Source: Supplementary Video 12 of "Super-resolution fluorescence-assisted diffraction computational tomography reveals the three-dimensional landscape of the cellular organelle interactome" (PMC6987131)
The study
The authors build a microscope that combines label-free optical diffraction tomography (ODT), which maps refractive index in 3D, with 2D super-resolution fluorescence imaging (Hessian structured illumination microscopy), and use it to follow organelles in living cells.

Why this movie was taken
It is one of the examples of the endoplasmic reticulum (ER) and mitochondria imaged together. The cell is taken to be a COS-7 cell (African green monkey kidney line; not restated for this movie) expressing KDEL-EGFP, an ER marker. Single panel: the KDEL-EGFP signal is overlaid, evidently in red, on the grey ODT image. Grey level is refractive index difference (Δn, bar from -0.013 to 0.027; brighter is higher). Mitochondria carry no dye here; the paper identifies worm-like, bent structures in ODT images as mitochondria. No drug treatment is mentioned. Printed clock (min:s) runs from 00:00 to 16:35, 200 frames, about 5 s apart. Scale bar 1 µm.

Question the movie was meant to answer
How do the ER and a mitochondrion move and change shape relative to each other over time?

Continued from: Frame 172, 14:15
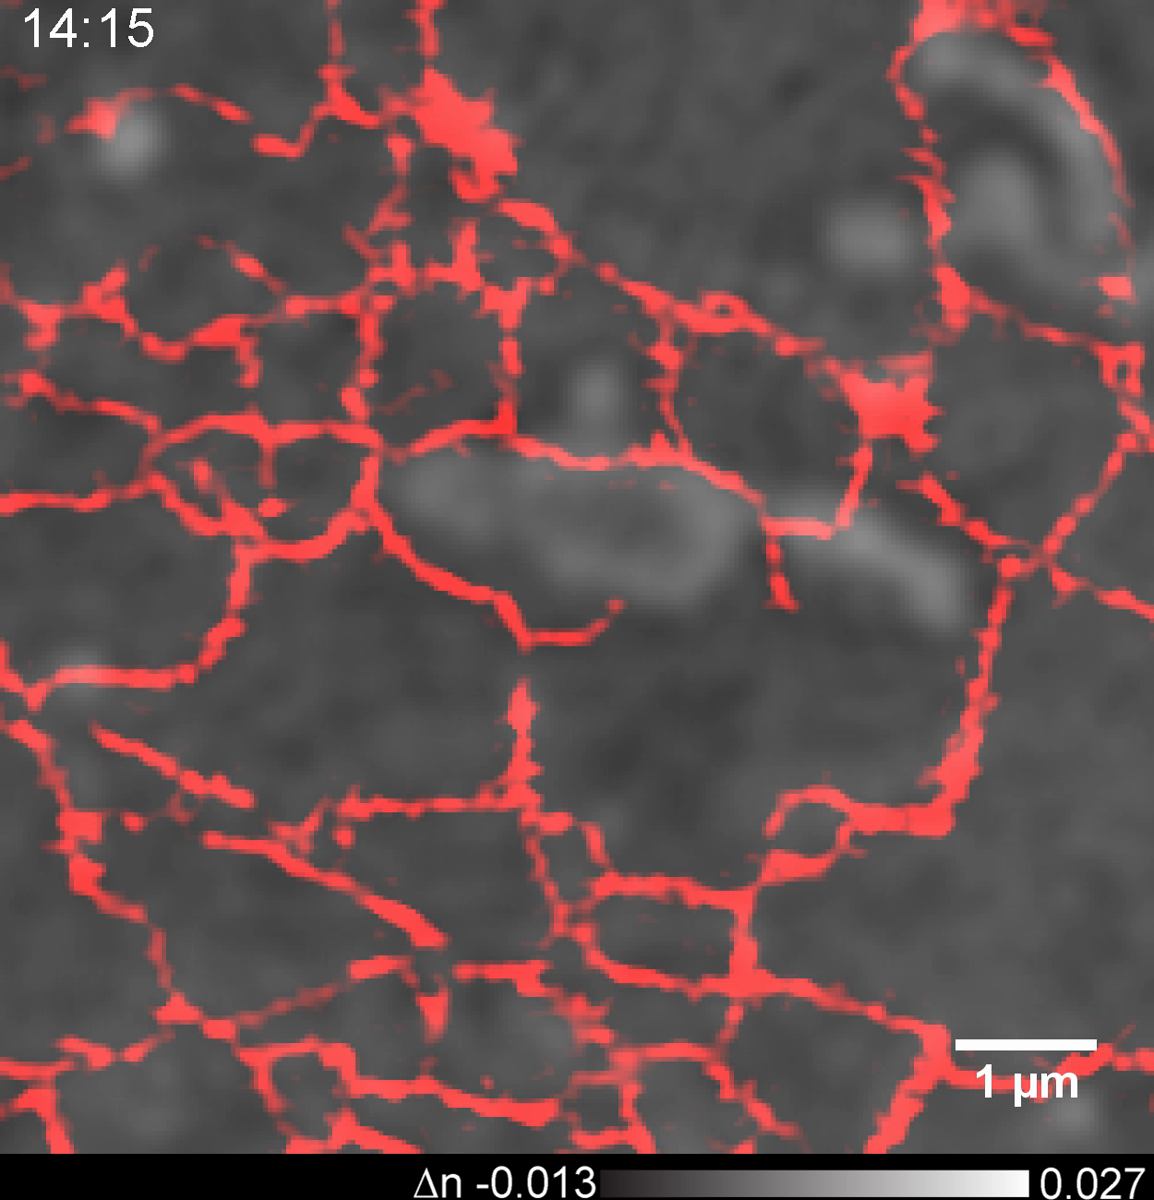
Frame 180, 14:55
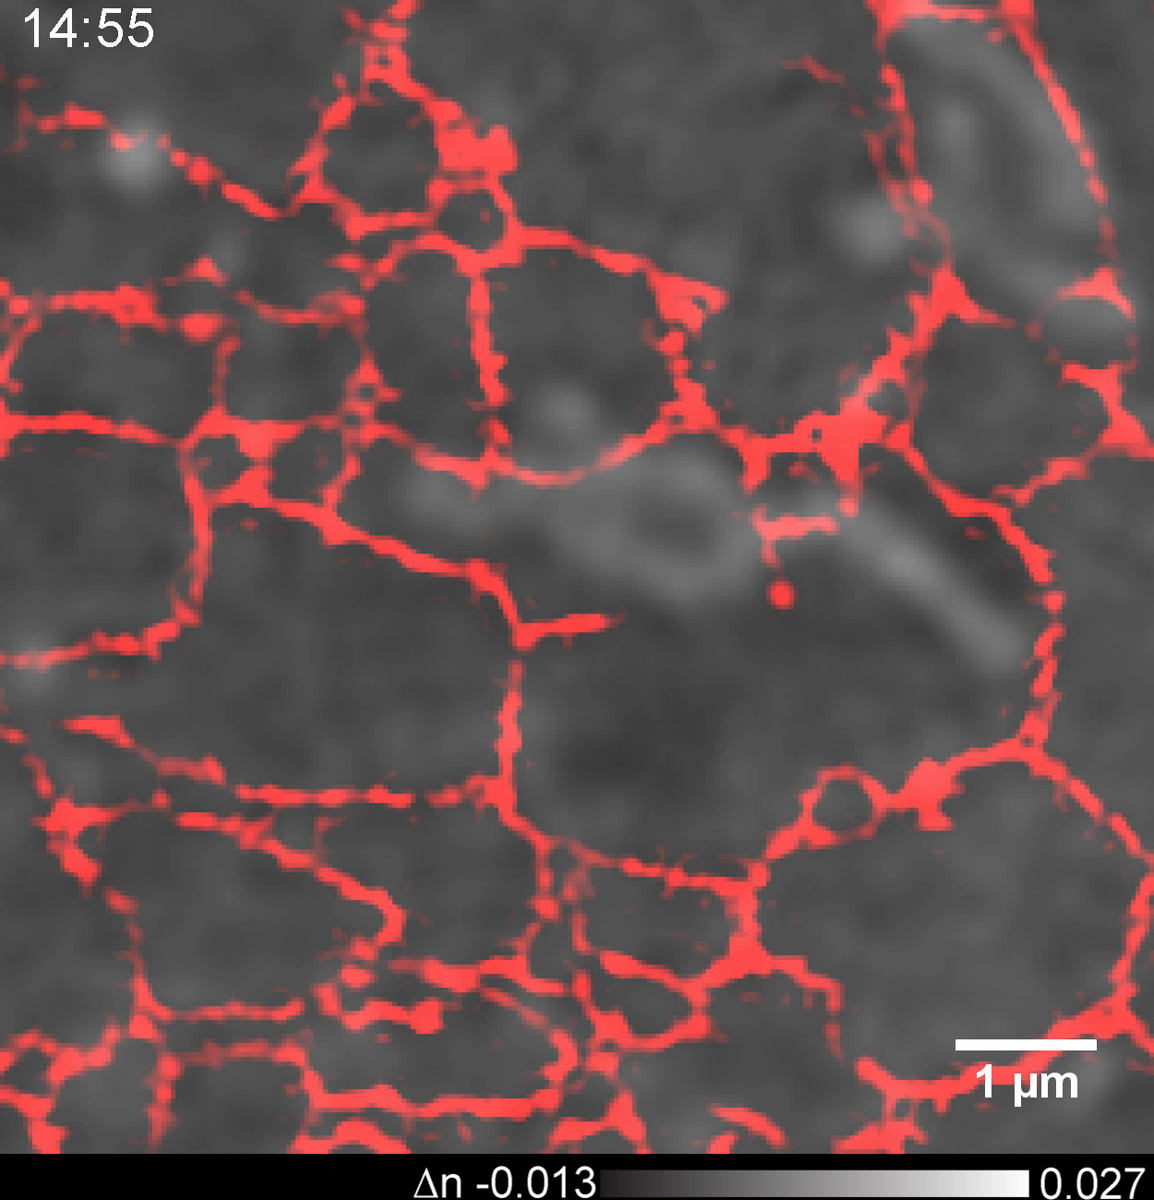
The folded mitochondrion keeps drawing out its arm. The arm straightens and thins as its tip advances another 0.5 µm, almost reaching the ER tubule ahead by 14:55, while the body narrows into a small lobe at its opposite end and keeps a clear rim around a low-index core. It is becoming a ring with an arm on each side, as motor pulling from both ends would make it. ER still crosses the neck, but the neck never breaks and grows more distinct after 14:40, so the ER crossing has not led to division.

The stub tip again stays in place although the lining over the right shoulder lifts away and joins the dense junction. By 14:50 its upper part fades and the tip remains as an isolated spot about 0.3 µm off the mitochondrion, which points to an immobile partner such as the plasma membrane or cytoskeleton.

The dense body darts about 0.8 µm by 14:30, and the ER tubule beside it, now detached from the upper lining, bends onto it. The body then drifts back, leaving the tubule to straighten and rejoin the lining by 14:50: a brief attachment.

Below, the broken tubule reconnects to the hook by 14:40, probably by growth and fusion. Near the arm tip, a branch slides about 1.3 µm down its tubule between 14:40 and 14:55.

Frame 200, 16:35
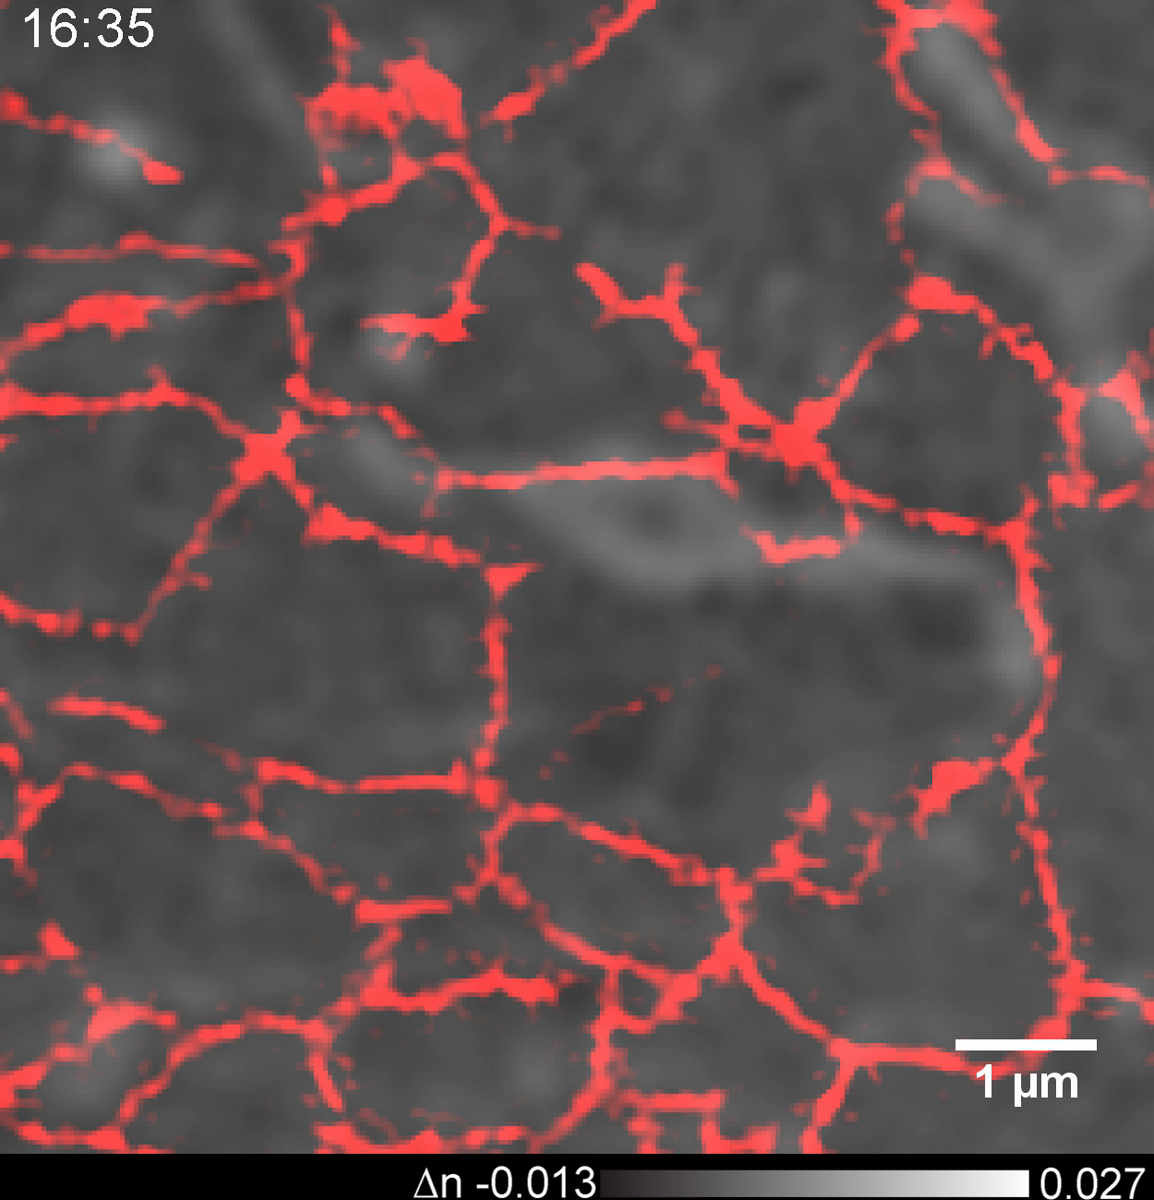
The mitochondrion ends the movie elongated but still carrying its ring. A rim around a low-index core persists in the middle, with a thin arm on each side, so the ends have been drawn out while the fold has not fully opened. The right neck stays continuous throughout. The right arm bows upward, then turns down along the ER tubule it met, as a held tip would make it do. On the left a thin tail joins the small lobe to the ring until about 15:40; the bridge then weakens to near background by 16:15 beside an ER strand, which could be fission, thinning or defocus.

ER still crosses the right neck without division there. The stub's tip holds its position below the neck until about 16:15, clear of the mitochondrion, then fades, so it was probably fixed to something else.

Between 16:20 and 16:35 the dense body moves about 0.9 µm, and the nearby tubule leaves the lining with its end on the body, good evidence for hitchhiking. Small polygons at left collapse into a star-shaped junction, probably under tension. The neighbour unfolds into a fork that includes its rounded tip.

Overall, the ER rewires within seconds while the mitochondrion reshapes over minutes, and lasting one-to-one contacts are not demonstrated.

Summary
The ER lumen, marked by KDEL-EGFP, forms a tubule network that constantly rebuilds, while unlabelled mitochondria, visible by their high refractive index, move and bend within it. In other cells, motors and membrane fusion drive such remodelling. At 00:00 the main mitochondrion is a gently bent rod about 6–7 µm long. It sprouts a side branch for about 10 s at 00:10 and shuttles lengthwise. Its left end curls into a small ring by 04:30; the right tip retracts only after 04:45, and the loop widens by 05:00. The organelle compacts to about 2.5 µm across by 07:55 and is a smooth oval around 10:20–10:55. An arm emerges at 12:50 and extends after 13:50, and a thin tail grows at the other end. At 16:35 a ring remains between the two arms; the right neck never breaks, but the left tail may have. Meanwhile, ER polygons close, split and merge within seconds to tens of seconds. ER lining comes and goes. Dense bodies, probably endosomes or lysosomes, repeatedly move with ER tubule ends.

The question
The movie answers this partly. It shows clearly that the organelles move on different timescales: the ER changes partners within seconds, while the mitochondrion slides, folds and re-extends over minutes (00:00, 05:50, 10:00, 16:35), apart from brief jumps and spikes (00:10, 04:50, 07:50, 10:05). Their movements are only loosely coupled. ER lining leaves while the mitochondrion stays still (08:35–09:10, 11:20–11:45), and an ER stub stays still while the mitochondrion leaves it and returns (07:35–08:05). Yet an ER tubule follows the new loop at 05:50, and the arm bends along a tubule at 16:35. The movie cannot prove tethering or show which organelle drives the other, because a 2D ER image over refractive index does not resolve contact in depth.

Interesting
1. The mitochondrion curls, compacts and is drawn out again without breaking at its right neck, keeping a ring in its middle; its neighbour also curls and later opens. This could reflect changing cytoskeletal pull or imaging stress: depolarized mitochondria shorten without fission into indented spheroids that look like rings (PMC5762872). Hooked or holed mitochondria also appear in Supplementary Videos 11 and 13, so such shapes are not unique to this cell. The shape change is fairly certain, closure of the ring is not. A membrane-potential dye, 3D imaging, lower light doses and microtubule disruption would test this.

2. An ER stub keeps its tip within about 0.1–0.2 µm for more than eight minutes (to about 16:15), from about 04:40 if its faint first appearance is included. The mitochondrion retreats up to half a µm from it and later slides past. This argues against a simple ER–mitochondrion tether and suggests an immobile anchor, perhaps at the plasma membrane or cytoskeleton. Confidence is high for the fixed position, low for the anchor. An ER–plasma membrane contact marker, labelled microtubules and split-fluorescent mitochondrial contact reporters would test it.

3. Dense bodies move with ER tubule ends (04:00, 05:40, 16:20–16:35), suggesting that tubules hitchhike and sometimes detach. Confidence is fairly high for joint movement, low for the bodies' identity. LAMP1, Rab7 and lipid-droplet labels, plus nocodazole or loss of ER–endosome tethers, would test it.

